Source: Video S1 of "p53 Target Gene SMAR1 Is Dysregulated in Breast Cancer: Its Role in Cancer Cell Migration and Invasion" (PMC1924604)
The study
The authors study the protein SMAR1 in human breast tumour samples and cancer cell lines, including how its gene is regulated and whether changing its level alters cell migration and invasion. For live imaging they scratch a cell layer and follow cells around the gap by time-lapse microscopy.

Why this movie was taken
It is the control for a set of three movies; the other two show cells stably expressing extra SMAR1 and cells treated with SMAR1 siRNA. Here the cells are control B16F1 mouse melanoma cells (described in the text as vector-transfected). Single panel, phase contrast, 10x objective, no fluorescent marker; the cell-free strip is the wound. Medium contained serum, at 37°C and 5% CO2. The methods give one image every 2 min over 10 h, but no clock is printed and it is unsure whether the file covers the whole period. The red bar at the top is probably a scale bar; its length is not stated for the movie (50 µm in the related figure).

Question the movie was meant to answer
How do control cells on either side of the wound behave over time, and what happens, if anything, to the gap?

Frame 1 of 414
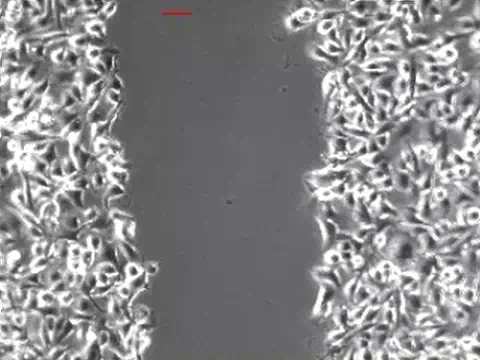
These B16F1 mouse melanoma cells form two crowded populations facing a strip of substrate that the scratch stripped of neighbours. B16F1 cells are known to crawl by polymerising branched actin, through Rac and Arp2/3, into thin lamellipodia, gripping with integrin adhesions and pulling the rear forward with myosin. Losing contacts on one side normally frees edge cells to protrude that way. Melanoma cells usually hold together more loosely than epithelium, so closure could come from individuals rather than a cohesive sheet. Serum supports both motility and division, so proliferation may also add to any advance. As the control, this movie sets the baseline against which raised or depleted SMAR1 can be judged.

At present the wound is fully open, with no cells crossing it. The margins are ragged, and a few cells jut from them, but broad lamellipodia are not obvious, although such thin sheets would give little phase contrast at 10x. Behind the edges, spindle-shaped and polygonal cells lie in mixed orientations, showing no common polarity toward the gap. Bright, rounded cells are thicker and less spread; some may be in mitosis, others loosely attached or injured by the scratch, and one frame cannot separate these. Migration itself cannot yet be judged.

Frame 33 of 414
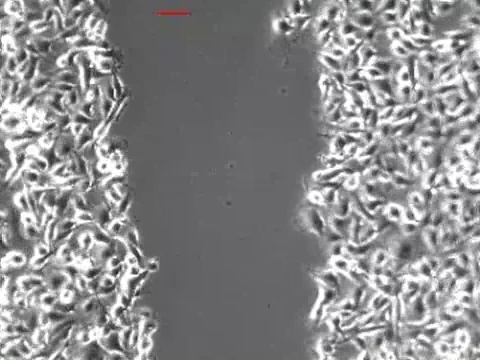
The control cells are motile, but so far their movement mostly reshuffles neighbours and does not close the wound. Within the right-hand population, a sparse patch behind the edge fills as surrounding cells move or extend into it, so local space can draw cells inward as well as toward the scratch. Division could contribute, but I can't follow a clear one here.

Both margins stay close to their starting positions, with small local gains and retreats. The clearest response is on the right edge, where one cell spreads into a broad, low-contrast fan facing the gap, probably a lamellipodium driven by branched actin. Near the top of the same edge, a small group shifts a little further out, while cells just below draw back. On the left, several edge cells lie along the margin instead of pointing across it.

The edge cells may still be rebuilding adhesions and polarity after scratching, or their protrusions may simply not yet persist. Individual, uncoordinated starts fit the loose cohesion suggested earlier.

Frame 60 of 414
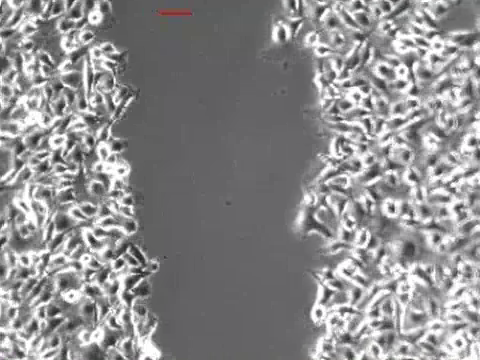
The control cells are beginning to turn local spreading into small outward gains on both sides, though the wound stays wide open. About half of each margin now lies a little further out than at the start, and the gap is roughly 7% narrower.

On the left, stretches of the upper and middle margin move out while the jutting cell lower down barely shifts. Midway along that edge, a thin, faint lamella extends ahead of a cell, and the margin then fills out to about the same place. This fits actin-driven protrusion followed by myosin-assisted movement of the cell body, although neighbours pushing from behind could contribute. Just below, cells that had lain along the margin give way to ones pointing across it, so some edge cells may now be polarising toward free space.

On the right, a broad, faint, ruffled sheet spreads beneath the bright tip cell of the upper group, probably a lamellipodium whose body has yet to follow. The fan-shaped cell keeps its wound-facing front, now more sharply outlined, with processes stretching back to neighbours, but gains little. Adhesions or those attachments may still hold its rear. Cells behind both edges keep exchanging positions without common alignment.

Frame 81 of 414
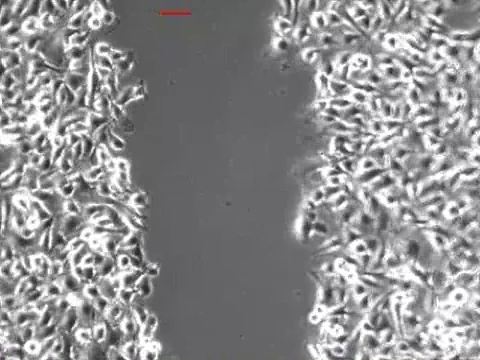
The control cells keep exploring the wound, and the gap narrows steadily along the upper and middle margins while the lower ones barely shift. On the left, the jutting cells of the upper margin extend further, and a cell midway down moves outward. These separate gains again point to individual crawling.

On the right, faint, flattened extensions spread ahead of the middle margin, probably actin-rich lamellae, while the brighter cell bodies behind them hardly advance. Adhesion or contraction may not yet be strong enough to pull the bodies along. The fan-shaped cell draws in its long rear processes and becomes more compact, yet its front holds its place, so its rear attachments alone were not what held it back; its protrusion may simply be stalled.

Lower on the right edge, a smooth, round cell with one dark centre splits in place into two touching bodies that stay paired, the pattern expected of division. Deeper in that population, an elongated cell rounds up and shows more than one dark centre, perhaps dividing too. Proliferation is therefore adding cells, here even at the margin, but the new pair does not visibly push the edge outward.

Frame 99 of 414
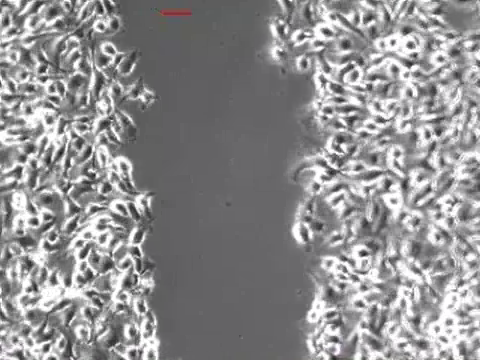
The control cells are turning exploratory protrusions into better-defined leading edges, and their uncoordinated gains now add up: about three quarters of each margin has moved outward since the start, leaving the gap roughly 15% narrower. On the right, the faint extension along the middle margin becomes a sharply curved front joined to a cell behind it. The front holds its reach while its outline strengthens and the body follows slightly, as expected if the lamella is thickening or gaining adhesions that myosin can pull on. The fan-shaped cell below keeps contracting around its body and makes almost no headway, so compaction alone is not producing translocation.

On the left, the jutting upper cells move a little further out, the foremost with several short, pointed processes and no single dominant front. Just below, another cell spreads a dark lamella toward the gap. The lower margin stays put, and the small cell that had jutted from it draws back among its neighbours.

Well behind the right edge, the rounded, multi-centred cell stays lobed for a while. That could be division or blebbing; I can't resolve two separate daughters.

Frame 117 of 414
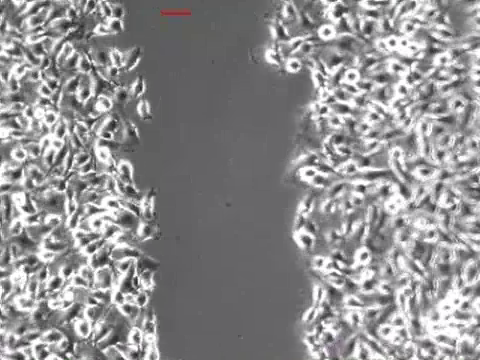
The control cells keep closing the wound at a steady pace: the gap loses another 4-5% of its starting width, as fast as at any time so far, and is now about a fifth narrower. Most of the upper and middle margin on both sides contributes, so many small, independent gains are doing the work.

On the right, the cell behind the sharply curved front changes from elongated to compact and bright, and two dark-centred bodies then lie side by side there. The front's outline fades but holds roughly the same reach. Myosin contraction could be gathering the body behind a stalled lamella; division is also possible, though a neighbour moving alongside would look the same.

On the left, the foremost jutting cell or small cluster loses its short processes, becomes compact, and resolves into two bodies spaced along the margin. This could be division or two touching cells separating; either way, it adds little forward advance. Lower down, an edge cell pushes out a dark, tapering lamella.

In the upper right-hand population, two cells become smooth and round, probably in mitosis or partly detached. The fan-shaped cell remains stalled, so compact shape still doesn't predict forward movement.

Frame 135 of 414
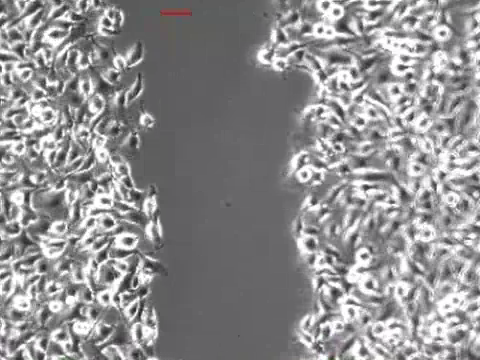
The control cells are clearly dividing while they crawl. The two cells that had rounded up in the upper right-hand population both split almost together into tight pairs, each smooth circle with one dark centre becoming two, and a round cell deep in the lower left-hand layer does the same at the end. Mitosis thus explains much of the rounding inside the layers.

The edges now gain more slowly than before. On the left, the two bodies that separated along the edge diverge in shape: the upper becomes a slender spindle, while the lower rounds up and sits apart from its neighbours. Further down, cells just behind the edge lie lengthwise toward the wound, yet those in front of them stay parallel to the margin, so local polarity appears without a concerted push. Below them, the dark, tapering lamella extends slightly further.

On the right, the rounded cell beneath the projecting upper group flattens against it as the group edges outward, suggesting that it has re-adhered or left mitosis. Behind the curved front, one compact body becomes a smooth ring, possibly entering mitosis. The fan-shaped cell still makes no headway.

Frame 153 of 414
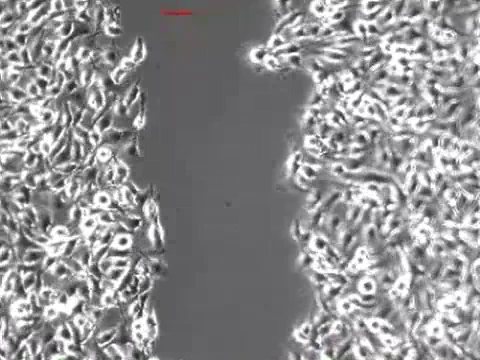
The control cells now show a first hint of moving as a group, though only in one place. The projecting upper group on the right edges further into the wound, and several cells behind it become slender and line up along its direction. The leading cells may be pulling through transient contacts, or followers may be streaming into the space they vacate; either way, my earlier picture of purely individual crawling needs loosening here.

Elsewhere, shape changes yield little advance. On the left, the isolated rounded cell spreads again as a teardrop along the margin, so it was alive and only temporarily rounded. On the right, the smooth ring-shaped cell behind the curved front develops a partition, resolves into two bodies and respreads, which favours division right behind the edge; the front itself gains slightly.

Deeper on the right, another round cell with one dark centre becomes two-centred in place. Several more cells round up on both sides, three of them close behind the left margin, probably entering mitosis. Proliferation is thus adding cells near both edges, but its contribution to closure remains unshown.

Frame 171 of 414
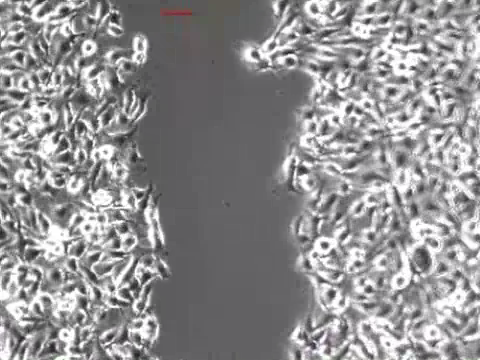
The control cells keep dividing and shuffling behind the edges, while the wound narrows only slightly. On the right, the projecting upper group still leads: its foremost cell moves slightly further out behind a faint fringe while slender followers stay aligned behind it, so this local streaming persists. Contact or following could maintain it; the frames can't say which.

Just behind the left margin, a large, round cell that had stayed one-centred splits into two adjacent bodies, and the two soon flatten. This is a clear division, yet the cells in front of it keep their place along the edge, so new cells here do not push the margin. Above, another rounded cell turns lobed, either dividing or blebbing, and a further one newly rounds up. Well behind the right edge, a smooth round cell also becomes two-centred.

On the left edge, the teardrop cell and its neighbours form a splay of slender cells with slightly advanced tips, while the upper jutting cell rounds and shortens.

Deeper in the right-hand population, a dark, granular body enlarges among the cells. It could be a swelling or dying cell, a large vacuole, or an unusually big cell becoming visible among its neighbours.

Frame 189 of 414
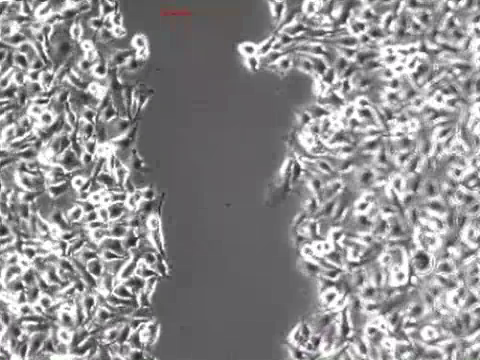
The control cells are still dividing inside both layers, while the wound narrows only where single edge cells push out. On the left, the lobed cell behind the margin resolves into adjacent dark-centred bodies, at times three, favouring division, possibly an uneven one, over blebbing. Nearer the top, a smooth round cell becomes a pair, and a round cell just behind the right edge does much the same. Proliferation is adding cells, yet the nearby margins barely move.

On the right, a cell midway along the edge sends a broad, faint sheet obliquely into the wound, probably an Arp2/3-driven lamella, and its body has yet to follow. The projecting upper group gains little: its foremost cell fills its earlier faint fringe, with a second body beside it. On the left, the splayed slender cells open their tips slightly outward, but those below remain parallel to the margin.

The swollen granular body becomes smaller, rounder and more evenly outlined without breaking up, weakening my suggestion of a dying cell. A large cell rounding up fits, and so does a vacuole losing volume.

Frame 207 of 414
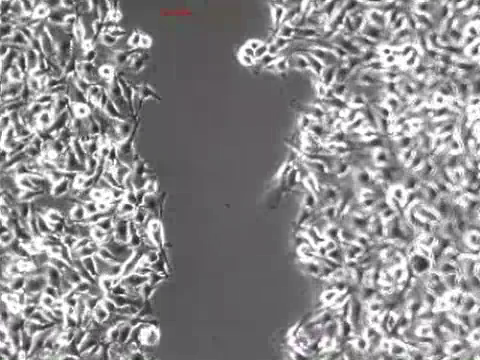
The control cells' most advanced leader on the right appears to divide, and its group stalls with it. The foremost cell of the projecting upper group stays compact with a single dark centre, then becomes two-centred and forms two bodies, so three small cells, counting the one already beside it, pack into a tight cluster at the tip. Slender followers stay aligned behind them. In other cells, mitotic entry dismantles the integrin adhesions (PMC9106588), which would cost a leader its grip; ordinary contraction of the crowded tip could add to the stall.

Midway down that edge, the broad faint sheet holds its reach as the cell bodies behind it shift slightly forward and another slender cell lines up alongside. That delayed following fits a lamella gaining enough grip for myosin to pull on, though the gain is small.

On the left, one splayed cell draws out a pointed process into the wound, and a small stretch of margin lower down fills outward. Behind them, a nearby cell rounds up smoothly, probably entering mitosis. The granular body stays round and does not shrink further, so an emptying vacuole looks less likely than a large rounded cell.

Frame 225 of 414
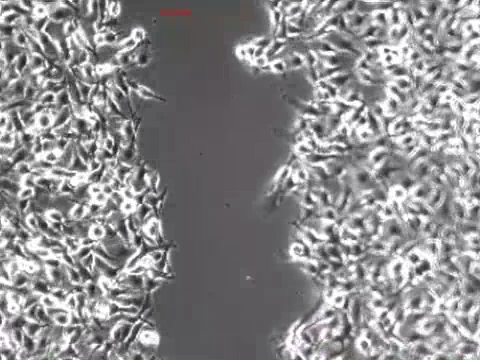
The control cells continue to alternate between compact and stretched states, and only a few turn that into net movement. On the left, the splayed cell that drew out a pointed process now brings its body forward behind it, becoming a wound-facing spindle with its tip a little further out. This fits protrusion, adhesion and then myosin-driven pulling. Above it, the jutting rounded pair gives way to a stretched form without advancing. Small points lower down also gain slightly.

On the right, the tight cluster at the tip of the upper group loosens into a narrower row and edges out only slightly, as expected if the new cells there are regaining adhesion. Motility at the tip was paused, not lost. Below it, thin processes enter a recess in the edge, while the oblique sheet nearly holds its reach.

Deeper on the right, the round granular body abruptly becomes angular and splits into three dark-centred parts, which then persist side by side. One possible reading is a large, perhaps polyploid cell dividing three ways, as tetraploid cells in other lines sometimes do (PMC3208627). Fragmentation in death or neighbours separating could look similar.

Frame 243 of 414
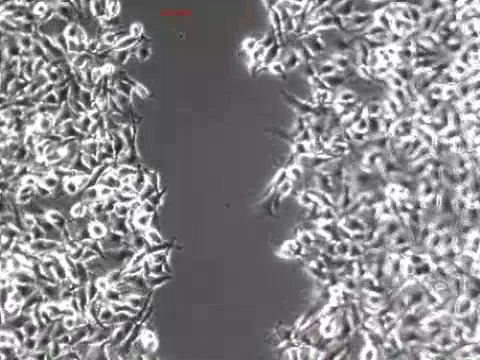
The control cells trade one edge advance for another, so outward gains are reversible and the wound remains wide open. On the left, the wound-facing spindle that had brought its body forward now gradually withdraws its tip and shortens. Its adhesions probably failed to hold against contraction, so I placed too much weight on that gain. The upper group on the right also bunches up again and gives back a little ground.

The clearest advance is lower on the right, where a compact, rounded edge cell steadily sends a tapered front into the wound and its bright body shifts outward. This fits re-spreading into crawling, though a crowded neighbour may contribute. On the left, a long slender process extends a little further while the margin around it barely moves.

Behind that margin, a smooth round cell stays round throughout, consistent with mitosis or weak attachment, but I see no division. The three dark parts left by the granular body persist among their neighbours without dispersing. That fits living daughter cells better than fragments of a dead one, though overlapping cells still can't be excluded.

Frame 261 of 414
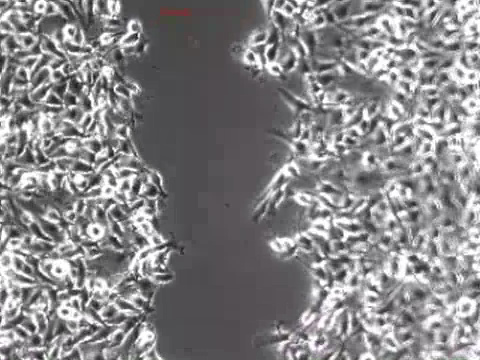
The control cells now make their clearest gains on the right edge, again through a few separate leaders. Midway down, the cells behind the oblique sheet stretch from compact bodies into parallel spindles, and their tips push slightly further out. The shared direction suggests that actin-driven protrusion is now paired with enough grip to draw the bodies forward, perhaps with neighbours guiding one another. Below them, the compact edge cell keeps moving outward on a narrowing link to the layer, so it travels while still rounded. Near the bottom, a faint process also lengthens into the wound.

On the left, the withdrawn spindle shortens further. Lower on that edge, a bright round cell abruptly becomes a lobed cluster that starts to flatten, which fits division, though blebbing is possible; the margin there doesn't advance. Behind it, another cell gradually rounds up, while the persistent round cell still hasn't divided, making delayed mitosis or weak attachment more plausible than a routine division.

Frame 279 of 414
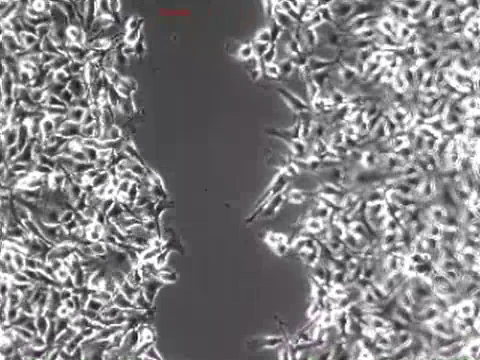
The control cells keep gaining ground through separate leaders on the right, while dividing or re-spreading cells add little reach on the left. The parallel spindles midway down the right edge draw into a tighter bundle and push their tips slightly further out, so this advance, unlike the withdrawn left spindle, has held. Near the bottom, the faint process thickens into a wound-facing spindle as a cell body fills it, which fits a lamella gaining grip before myosin pulls the body in. The compact edge cell inches outward and now looks multi-lobed, through division, blebbing or a neighbour joining it. The upper group's foremost cell also edges out behind a faint fringe.

On the left, the lobed cluster flattens, and a slender cell lies along the margin beside it. The long-persistent round cell finally becomes two-centred, blebs at its surface and then settles into two adjacent dark-centred bodies. Delayed division with blebbing at cytokinesis now fits best, though blebbing in a sick cell isn't excluded. Its rounded neighbour loses its smooth outline early, probably dividing or re-spreading.

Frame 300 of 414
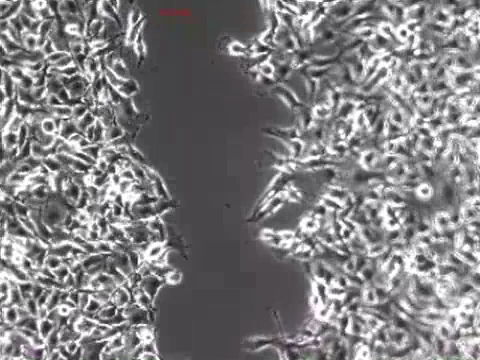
The control cells extend their reach through the same few leaders, and some now draw neighbours out behind them. In the upper right group, the foremost cell pulls ahead of the cluster behind a ruffled fringe, trailing a narrow link to it. This fits Arp2/3-driven protrusion with enough grip to move the body. The compact edge cell stretches into elongated bodies in a chain back to the layer; contact or simple following could explain the chain. The neighbouring spindles hold their tips while a rounded cell elongates alongside.

On the left, a thin lamella low on the edge spreads slightly outward, while a cell just below rounds up instead of advancing. Deeper on the right, another cell rapidly becomes smooth and bright and stays round, probably in mitosis, with no division visible.

Behind the left margin, a diffuse grey area becomes a distinct, broad, pale patch with one dark centre, wider than the cells around it. It is most simply a very large, flat cell with its nucleus at the centre, perhaps polyploid, though a thin area holding several overlapping cells is possible.

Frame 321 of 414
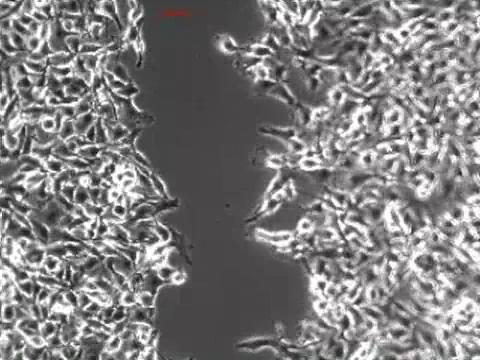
The control cells gain a little more ground through the same separate leaders, while a division deeper on the right adds cells far from the wound. The smooth round cell there stays single-centred at first, then resolves in place into two adjacent dark centres. This supports my mitosis reading, and its distance from the edge makes a direct push on the margin unlikely.

In the upper right group, the foremost cell moves further out behind its fringe and stretches its link to the followers, so it is outpacing them. Lower down, the chained cells draw into a slimmer, wound-facing form with a slight gain. The bottom spindle also extends as its upright side process shortens, perhaps concentrating protrusion at one front. The parallel spindles mostly hold.

On the left, a cell on the upper-middle margin spreads a pointed lamella outward, and the low lamella creeps on. The rounded cell below it hasn't visibly divided. The large flat cell behind that margin keeps its dark centre, but its outline changes from round to angular, probably as neighbours press into or over it.

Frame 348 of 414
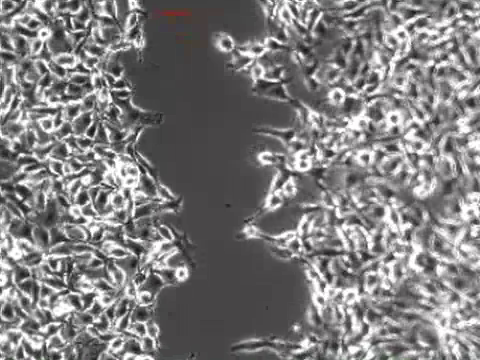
The control cells keep converting single protrusions into reach, now on both sides, but without drawing the neighbouring edge along. On the left, the pointed lamella on the upper-middle margin steadily lengthens into a broad tongue, one of that side's clearer gains, while the cells just above it pull back slightly. This fits local Arp2/3-driven protrusion, not pressure from a crowded layer, which would be expected to push the edge more evenly.

On the right, the chained cells taper, then a bright, compact body appears at the very tip, joined to the layer by a long, thin link. Myosin probably gathered the leader's body at its front while its rear stayed attached. The spindle above reaches almost the same spot, so the two may touch. The bottom spindle slims and extends slightly; the upper group's leader hardly gains.

The rounded cell low on the left edge still hasn't divided, so weak attachment is now as plausible as mitosis. The large flat cell behind that margin keeps its dark centre while its outline narrows further, so it persists as neighbours close in.

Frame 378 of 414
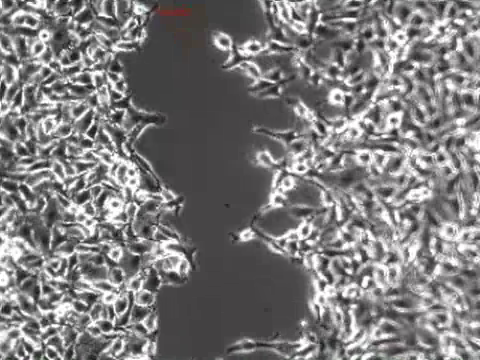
The control cells have stopped narrowing the wound overall: its cell-free area hardly changes, because small gains by leaders are offset by retreats between them, and the cells are now stretching their layer more than extending it. On the right, the compact tip cell pushes a small process ahead and its body edges outward. Behind it, the space between its chain and the spindle above widens into a cell-free window framed by thin links. Contact with the spindle now looks likely. At the lower flank of the upper group, a cell's tail no longer reaches the neighbours below, deepening a recess. Loose adhesion under myosin tension would explain both openings, so leading-edge reach overstates the area covered.

On the left, the tongue narrows along its length while its tip gains only slightly, probably tension behind a gripping front. The rounded cell low on that edge loses its bright outline midway and flattens. I see no clear daughters, which favours temporary rounding over mitosis, though crowding could hide a division. The bottom right spindle extends slightly, and the wound remains open.

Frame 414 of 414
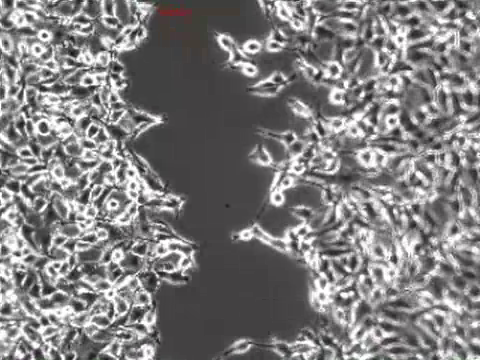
The control cells end with leaders breaking partly free of the layer and with no further closure, so the wound is narrowed but stays open. In the upper right group, the cell behind the leader rounds up and its process back to the layer disappears, while another below it also becomes compact. The leader stretches into a spindle without gaining much. Weak cell contacts under myosin tension could explain this separation; mitotic rounding is possible for the round cells.

Lower down, the process crossing the cell-free window withdraws as a body above it rounds up, leaving one larger opening spanned by a thin link to the stalled tip cell. Only the bottom spindle gains slightly, its rear link thinning as the body slides forward. On the left, the tongue tapers to a point but holds its reach.

Behind the left edge, another cell becomes smooth and round, possibly entering mitosis. Overall, the gap has lost a little under half its width. Most of that came from many small, uncoordinated gains along both margins, fastest in the first third; later, a few leaders on the right carried closure until it stalled. These controls are motile and dividing, the baseline for judging altered SMAR1.

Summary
B16F1 cells close space by extending thin fronts, probably Arp2/3-driven lamellipodia, gripping the substrate and drawing the body forward, while loose contacts let leaders outpace neighbours. Each image is held for three frames, so the 414 frames hold only about 139 images: 4.6 h at 2 min each, or about 4.3 min each if they span 10 h. I time events by frame.

At frame 1 the wound is open, with ragged, mostly unpolarised margins. Narrowing is fastest early: by frame 117 most of both edges has moved out and the gap is about a fifth narrower. From about 135 slender cells align behind the upper right group, whose tip stalls at 195–207 as its leader divides. A left spindle advances, then withdraws, between 207 and 261. From 261 right-edge leaders hold their gains; a left tongue extends at about 321–348. After 348 closure stops, and leaders stretch or lose their links to followers. Round cells repeatedly split into pairs, for example at frames 69, 120, 159, 186 and 312, so proliferation is clear.

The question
The movie answers the question clearly for this field: control cells on both sides are motile and narrow the wound, but don't close it. The mean gap falls by roughly 40–45%, and the right margin supplies nearly two thirds of it. The gap shrinks to about a fifth of its starting width where opposing tips come closest, yet hardly changes along part of the lower wound. Early closure is spread along both margins as uncoordinated small steps; later, separate leaders and small groups make most of the advance. The movie only partly answers why: divisions near the edge did not visibly push it, but division and migration aren't separated, and real speed is uncertain. One control field can't show what SMAR1 does.

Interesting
1. Leaders outrun and partly detach from followers (frames 300–414), leaving cell-free windows and thin links, just as net closure stops. Weak cadherin adhesion under myosin tension could explain this. I am confident of the separation, not the cause. Image labelled cadherin and myosin, then strengthen adhesion or mildly inhibit myosin and measure separation.

2. The foremost cell of the upper right group appears to divide (frame 195) as the group stalls, while another edge cell rounds for a long time and respreads without visible daughters (about 300–378). So both mitosis and reversible rounding may pause migration. I am fairly confident of the leader's division, less so that it caused the stall. Combine a histone reporter with LifeAct and track each cell's rounding, division and displacement.

3. A large, dark granular body on the right rounds up and splits abruptly into three lasting parts (frames 168–261), and a very large flat cell with one dark centre lies behind the left margin from about 288. Polyploid cells, one of them dividing three ways, could explain both; swelling, death or overlapping cells remain possible, so confidence is low. A DNA label with a spindle or centrosome marker at higher magnification, plus a viability dye, would separate these.

